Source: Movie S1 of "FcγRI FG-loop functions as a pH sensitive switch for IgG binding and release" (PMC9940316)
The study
The authors study how the high-affinity human antibody receptor FcγRI (CD64) binds the Fc part of IgG, using crystal structures, mutants, binding measurements at different pH, and imaging of live cells.

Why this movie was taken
To follow receptor, antibody and antigen together in living human monocyte-derived macrophages. Preformed complexes of bovine serum albumin (BSA, the antigen) and rabbit polyclonal anti-BSA IgG were added with a labelled anti-FcγRI antibody right before imaging. Upper left, cyan: FcγRI (Alexa488 antibody). Upper right, yellow: BSA labelled with pHrodo, a dye that brightens as pH falls, so weak signal need not mean absent BSA. Lower left, magenta: anti-BSA IgG (Alexa633). Lower right: merge of all three. Confocal microscopy at 37 °C; the methods state one image every 20 s for 1 h. No clock or scale bar is visible in the frames seen.

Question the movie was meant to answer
Where are the receptor, antibody and antigen signals in and around the cells, and how do their brightness, position and overlap change over time, if at all?

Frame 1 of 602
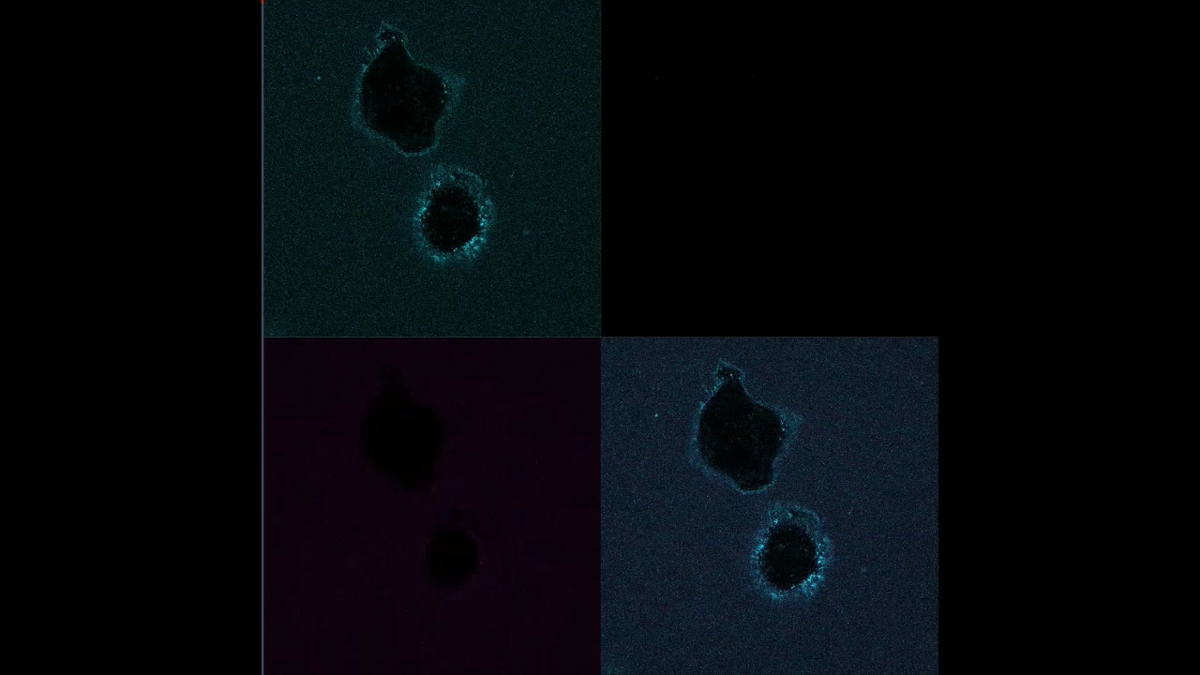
Two human macrophages are meeting antibody-coated antigen. FcγRI is a plasma-membrane receptor whose outer domains grip the Fc of IgG. In other studies, a complex carrying several IgGs crosslinks receptors, and signalling through the associated FcRγ chain drives uptake into endosomes that acidify and mature toward lysosomes, where antigen is degraded. The movie tests whether receptor, IgG and BSA make this trip together or part on the way; pHrodo should report BSA's arrival in acidic compartments.

At present the cells appear to be at the very start of binding. Anti-FcγRI marks the thin, spread margins of both cells, as a faint rim on the larger, irregular cell and a broader, punctate ring on the rounder one, which probably displays more accessible receptor or has a more folded edge. Those puncta could be receptor clusters, membrane ruffles or very early endosomes. Both cell bodies are dark against the hazy medium, so they exclude free antibody and hold little labelled receptor; unlabelled internal receptor would be invisible. IgG is likewise a weak glow outside with the cells in silhouette, showing no clear accumulation on or in them. pHrodo-BSA is essentially dark, as expected for antigen in neutral medium, so it may already be present or even bound.

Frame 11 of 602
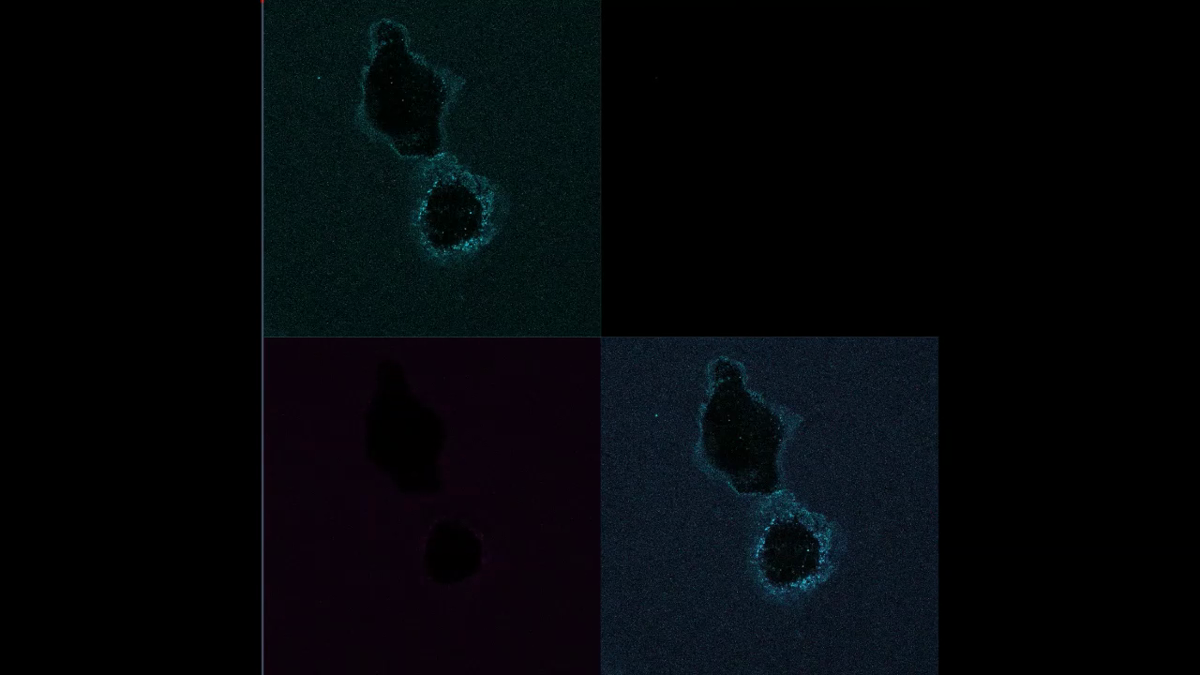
Both macrophages are actively reworking their edges, and labelled FcγRI is beginning to appear as separate spots over the cell bodies. The rounder cell pushes a thin, receptor-bearing sheet toward its neighbour until their margins meet or overlap, while the larger cell's narrow end broadens. Lamellae this broad and changeable are probably driven by branched actin; this could be ordinary exploration as easily as a response to the complexes.

The new spots are sparse but distinct against bodies that were almost empty. Small vesicles budding from the surface and carrying antibody-tagged receptor inward would explain them, as would receptor clusters on membrane folds crossing the focal plane. Most labelled FcγRI still sits in the margins, densest around the rounder cell.

IgG shows at most a trace along the rounder cell's rim, and pHrodo-BSA remains dark, so there is no evidence yet that antigen has reached acidic compartments. If the spots are endosomes, they may be too young to have acidified, or carry too little cargo to detect.

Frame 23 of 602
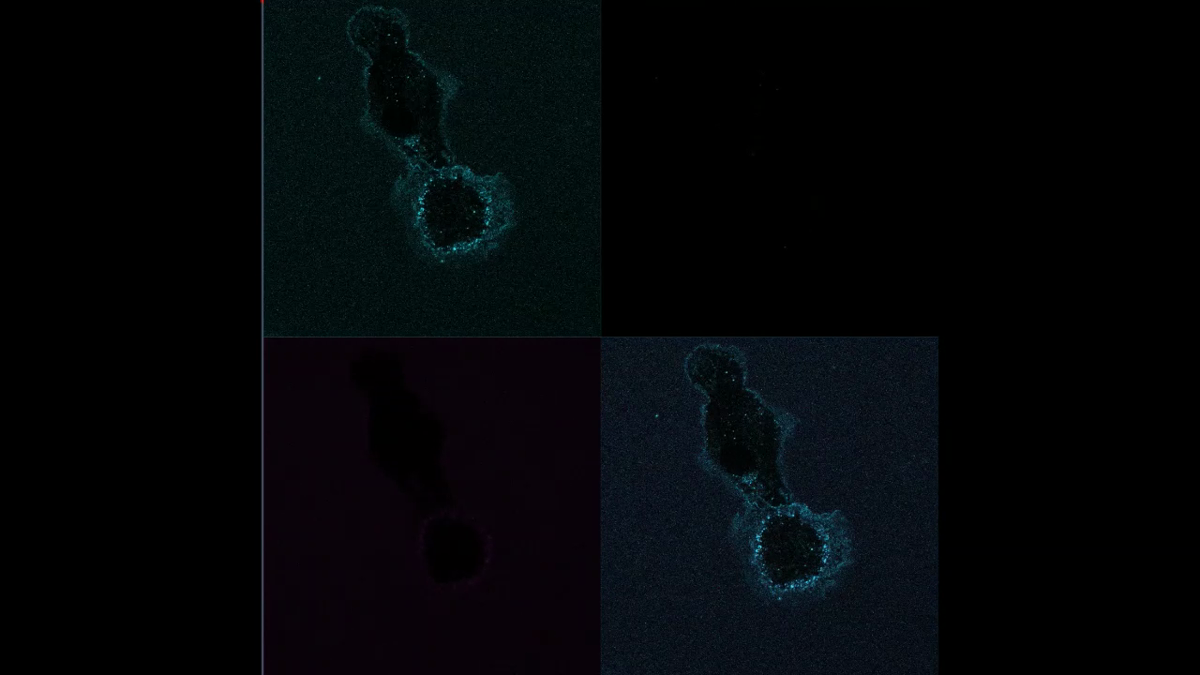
The macrophages are still remodelling their edges, and the first antigen signals are appearing while bound IgG becomes visible at the surface. The larger cell spreads its far end into a rounded lamella and pushes its near end against the rounder cell, whose sheet narrows at the contact while widening on its flanks.

FcγRI puncta gather tightly where the rounder cell's thin sheet meets its thick body, and a new patch forms in the larger cell near the contact. Clusters carried rearward by actin flow would fit, as would early endosomes or folded membrane. More fine spots dot the larger body, sparing a round area that is probably the nucleus.

IgG now stands out as a faint, spotty rim around the rounder cell, where receptor is dense. The rim itself is hardly brighter; the haze of free IgG has fallen by about a third since the start, and free anti-FcγRI falls with it. A focal shift or mixing of the added reagents would lower both, so bound complexes are probably being unmasked rather than newly arriving. A few barely visible pHrodo-BSA specks lie over the cells. They could be the first acidifying vesicles, but an extracellular particle also shows faintly, so a speck alone does not prove acidification.

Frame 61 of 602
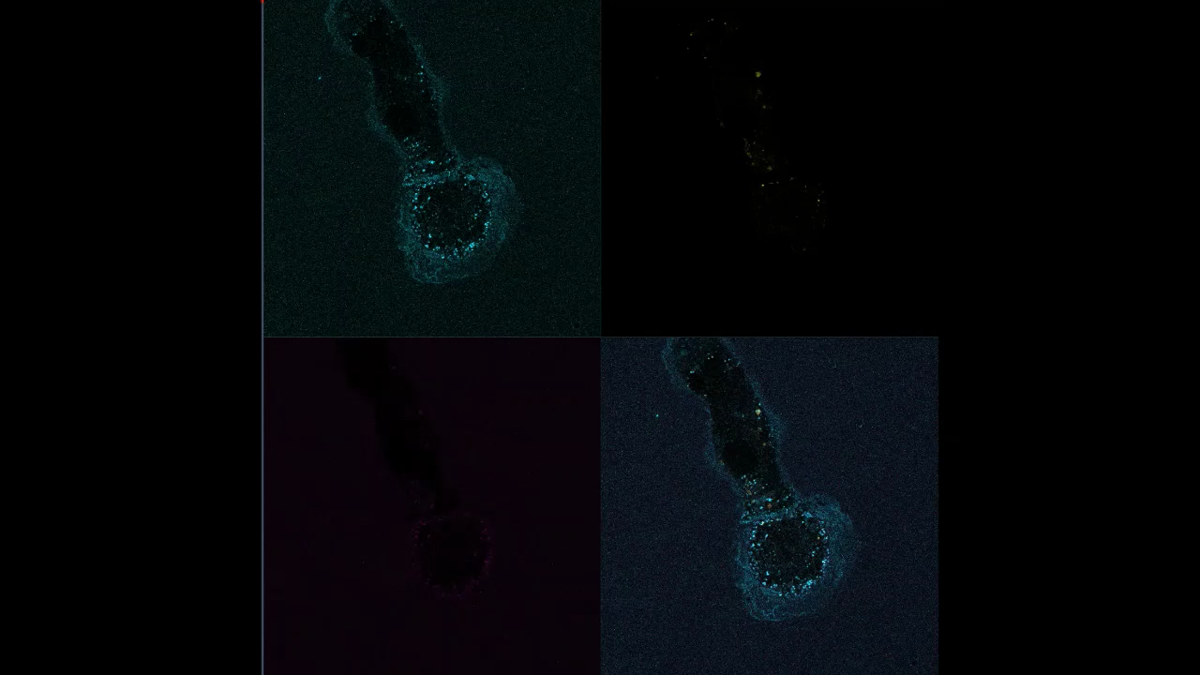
The macrophages are now probably carrying antigen into acidifying compartments. pHrodo-BSA brightens in discrete spots, first among the FcγRI puncta in the larger cell's end near the contact, then along its flank and around the rounder cell's body. The extracellular particle stays faint, which strengthens the case for acidification, although growing cargo per vesicle could also add signal.

FcγRI puncta in both cells become coarser and better separated, as expected if small endosomes fuse or receptor clusters merge. Some puncta overlap antigen in the merge, so at least part of the receptor may travel with BSA; many around the rounder cell show receptor with little pHrodo, perhaps because they are younger or still at the surface. The larger cell has more antigen spots despite its fainter receptor rim, so surface FcγRI alone does not predict this signal; other Fcγ receptors or fluid uptake may contribute.

IgG strengthens slightly as specks around the rounder body, with only traces in the larger cell. The rounder cell's lamella shifts from its flanks to its side away from the contact.

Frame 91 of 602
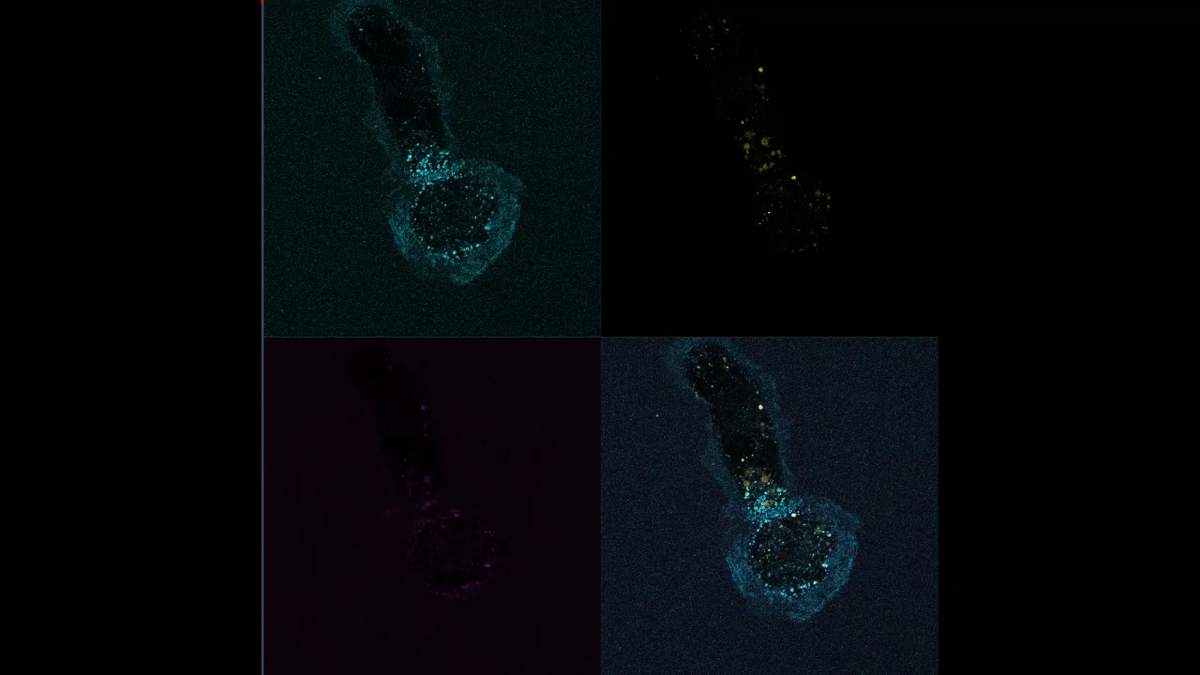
The larger macrophage is now gathering antigen and IgG together in acidifying vesicles, while most bright FcγRI sits in neighbouring ones. In its end near the contact, pHrodo-BSA grows from fine specks into larger, rounder bodies, as fusing and maturing endosomes would; several of these, and the bright vesicle on the flank, also carry IgG, so antibody and antigen appear to have stayed together. FcγRI puncta multiply and pack against the contact, mostly on its side of the antigen bodies, with only partial overlap. Receptor could be sorted away as compartments acidify, or these puncta may be younger endosomes not yet acidic; BSA could also have entered through other receptors.

The rounder cell shows the same trend more weakly, with small antigen spots and FcγRI puncta spreading across its body and IgG rising at its edge. A hazy patch carrying IgG and some FcγRI label approaches the contact from outside, perhaps an aggregate or membrane fragment; its capture is not yet clear.

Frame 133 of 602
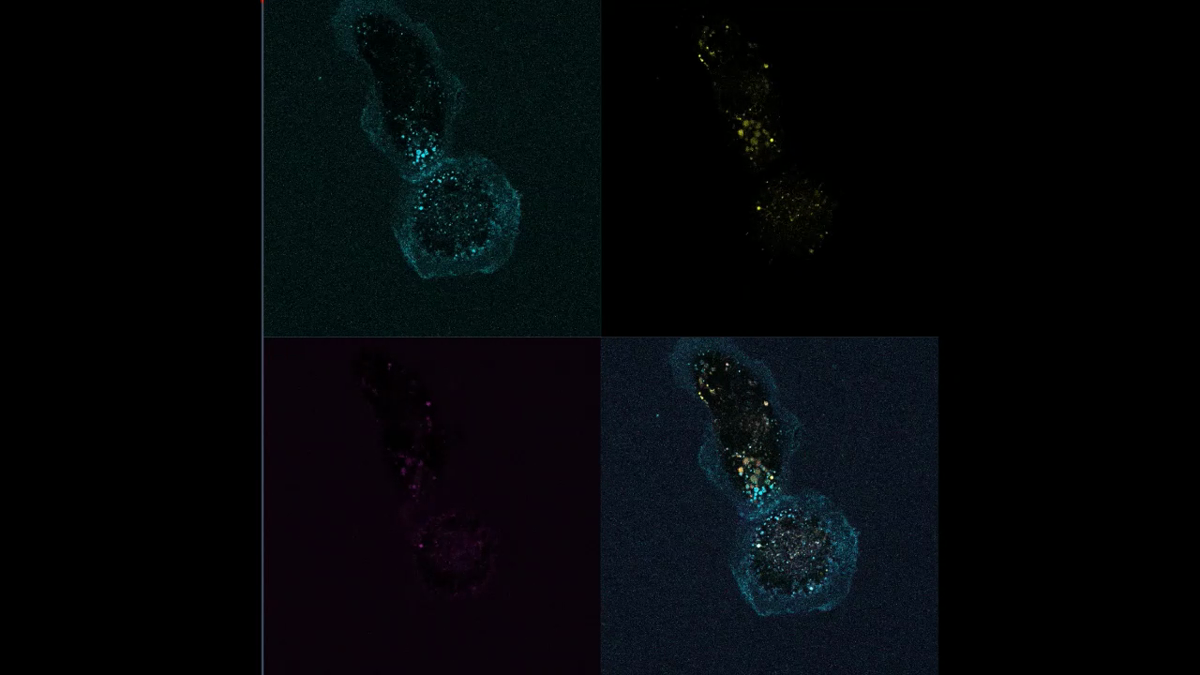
The larger macrophage is expanding its acidic antigen compartments while FcγRI still sits mostly in separate vesicles beside them. Near the contact, pHrodo-BSA bodies become more numerous and brighter, and IgG remains in several of them. A second group lights up at the cell's far end, so acidification is not confined to one pole. The packed FcγRI puncta next to the contact become slightly more numerous without a clear change in typical size, so clustering or continued uptake fits better than wholesale fusion. Roughly a third of the vesicles inside this end carry antigen, more than chance would give. Receptor sorting and later, not yet acidic uptake both remain possible for the rest.

The rounder cell's body fills with fine specks of all three labels, while IgG at its rim weakens. Its IgG, which had followed FcγRI more closely than BSA, now matches both about equally, as expected if receptor-bound complexes are moving from the surface into acidifying endosomes. However, a similar fine speckle appears over the larger cell's middle, so a slight focal shift onto another layer could contribute to both.

The larger cell fans lamellae from its flanks as its end narrows at the contact, and the rounder cell's trailing point flattens into an even skirt.

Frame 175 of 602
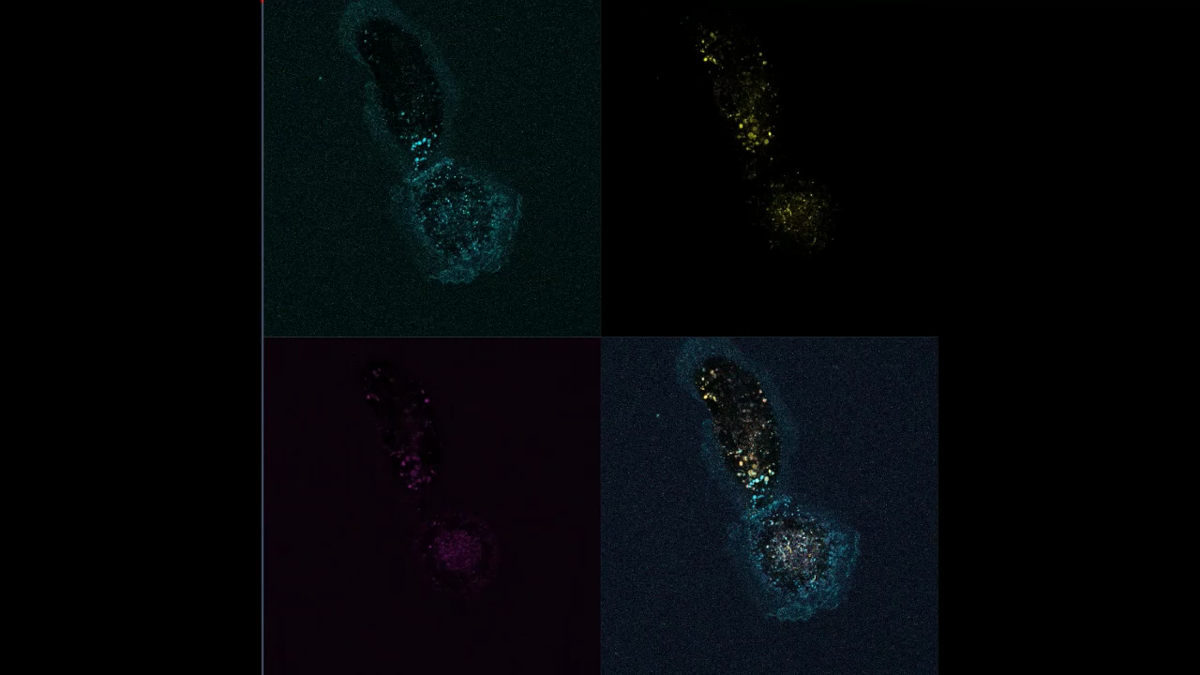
The rounder macrophage is now concentrating IgG and antigen in the centre of its body, as expected if surface-derived vesicles are carried inward, probably along microtubules by dynein. Its central IgG haze builds steadily into a dense, fine-grained patch while the rim stays weak, and pHrodo-BSA rises in the same region. Alexa633 is not expected to brighten with acidity as pHrodo does, so the IgG gain points to more cargo in the imaged layer. FcγRI specks also gather there and many signals overlap, although vesicles this small and crowded may only be neighbours. A focal change could still contribute, since fine speckle also increases in the larger cell's middle.

In the larger cell, receptor and antigen are becoming less separate. The share of FcγRI vesicles inside the contact end that carry pHrodo-BSA rises from over a third to about 60%, three times the chance level, and the share with IgG rises similarly. Receptor-bearing endosomes that acidify, or that fuse with antigen bodies, would explain this, so some of the earlier FcγRI-only vesicles were probably younger endosomes. FcγRI vesicles closest to the contact still lack antigen. Near the far end, antigen briefly lines up in short, elongated structures, perhaps tubular endosomes or aligned vesicles. The flank lamellae withdraw, and the rounder cell's smooth skirt becomes ruffled.

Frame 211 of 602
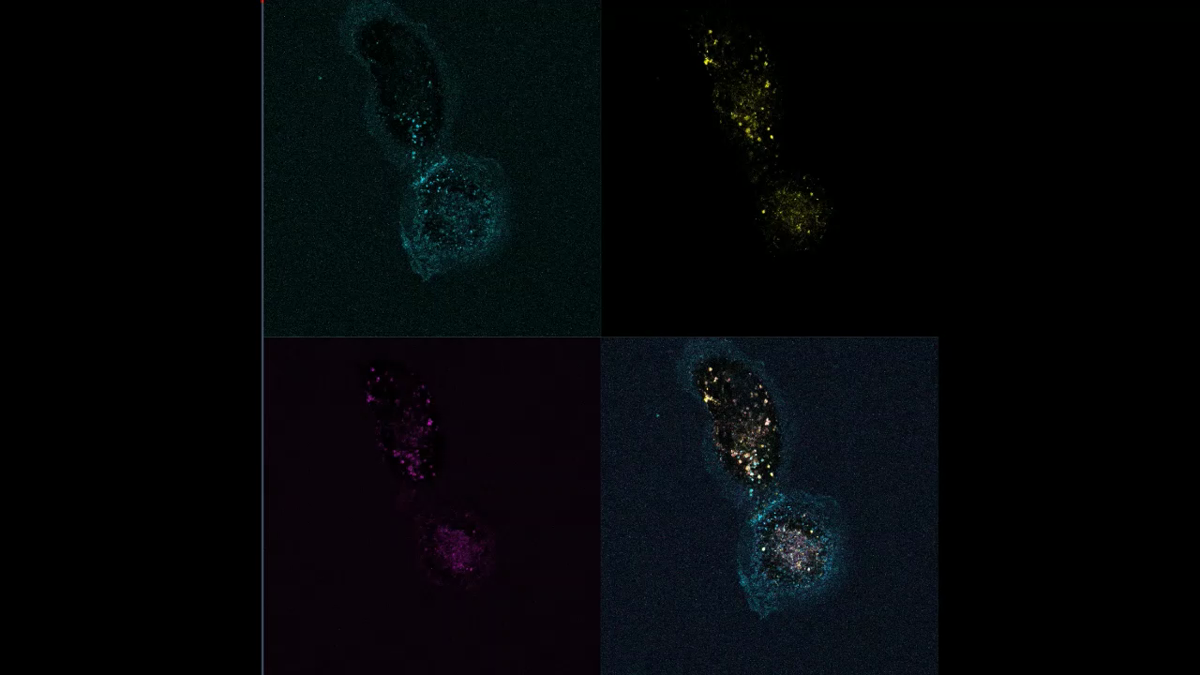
The larger macrophage is loading more IgG into its acidic antigen compartments, and most FcγRI vesicles still visible inside its contact end now belong to them. IgG strengthens along the flank, at the far end and near the contact, and many of these spots also carry pHrodo-BSA, so antibody and antigen still appear to travel together. Among the FcγRI vesicles lying in the cell body near the contact, about three quarters carry BSA and a similar share IgG, against about a fifth expected by chance. Joint uptake of receptor with its complex would give this, as would later fusion of separate endosomes. The outer, antigen-free vesicles next to the contact become few, and total FcγRI label in this end falls by about a third. Transport inward, fission or return of receptor to the surface could explain the fall, as could bleaching or movement out of focus.

FcγRI sharpens into a straight line at the cell-cell contact, then becomes shorter and patchier. Pressed or folded membranes would give this without true receptor recruitment. The rounder cell keeps its central IgG-antigen patch while its skirt withdraws on one flank and draws out into a ruffled point away from the contact, so its edge is still being remodelled.

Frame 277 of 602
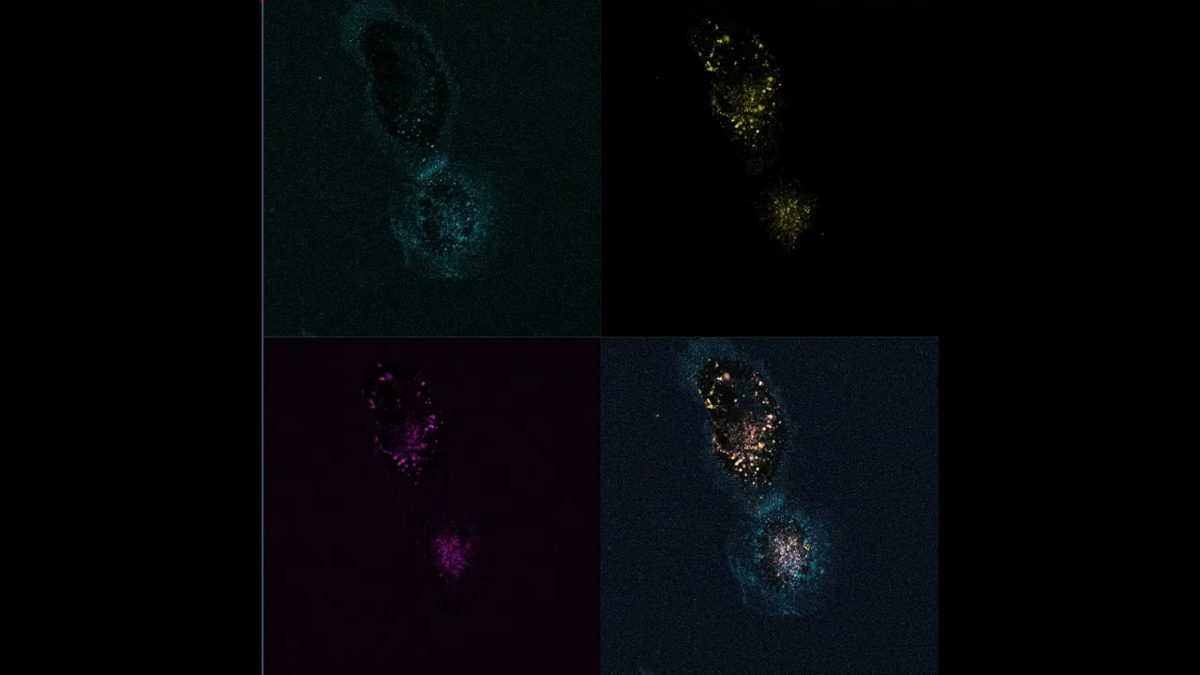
The larger macrophage keeps concentrating IgG with antigen in acidic compartments while FcγRI label fades from the vesicles they share. pHrodo-BSA and IgG strengthen together along its flanks and in the half facing the contact, and a large round body carrying both appears near the far end and persists, perhaps a fused late endosome. FcγRI label in the end near the contact falls by about half, leaving small, dim puncta. Most of those inside the cell body still carry antigen, so the receptor label is thinning out of mixed compartments rather than remaining apart from them. Receptor degradation would fit; in other human macrophages, multivalent Fc drives activating Fcγ receptors inside and to degradation (PMC5719016). Sorting back to the surface, loss of the label or bleaching would also fit, although FcγRI stays visible in the neighbour and at the contact.

The rounder cell draws its IgG-antigen patch into a tighter central cluster as peripheral antigen spots fade, supporting inward transport. FcγRI puncta mostly surround that cluster, with some overlap. At the contact, the FcγRI line widens into a band, probably overlapping or folded membrane, while the ruffled point rounds off into a broader skirt.

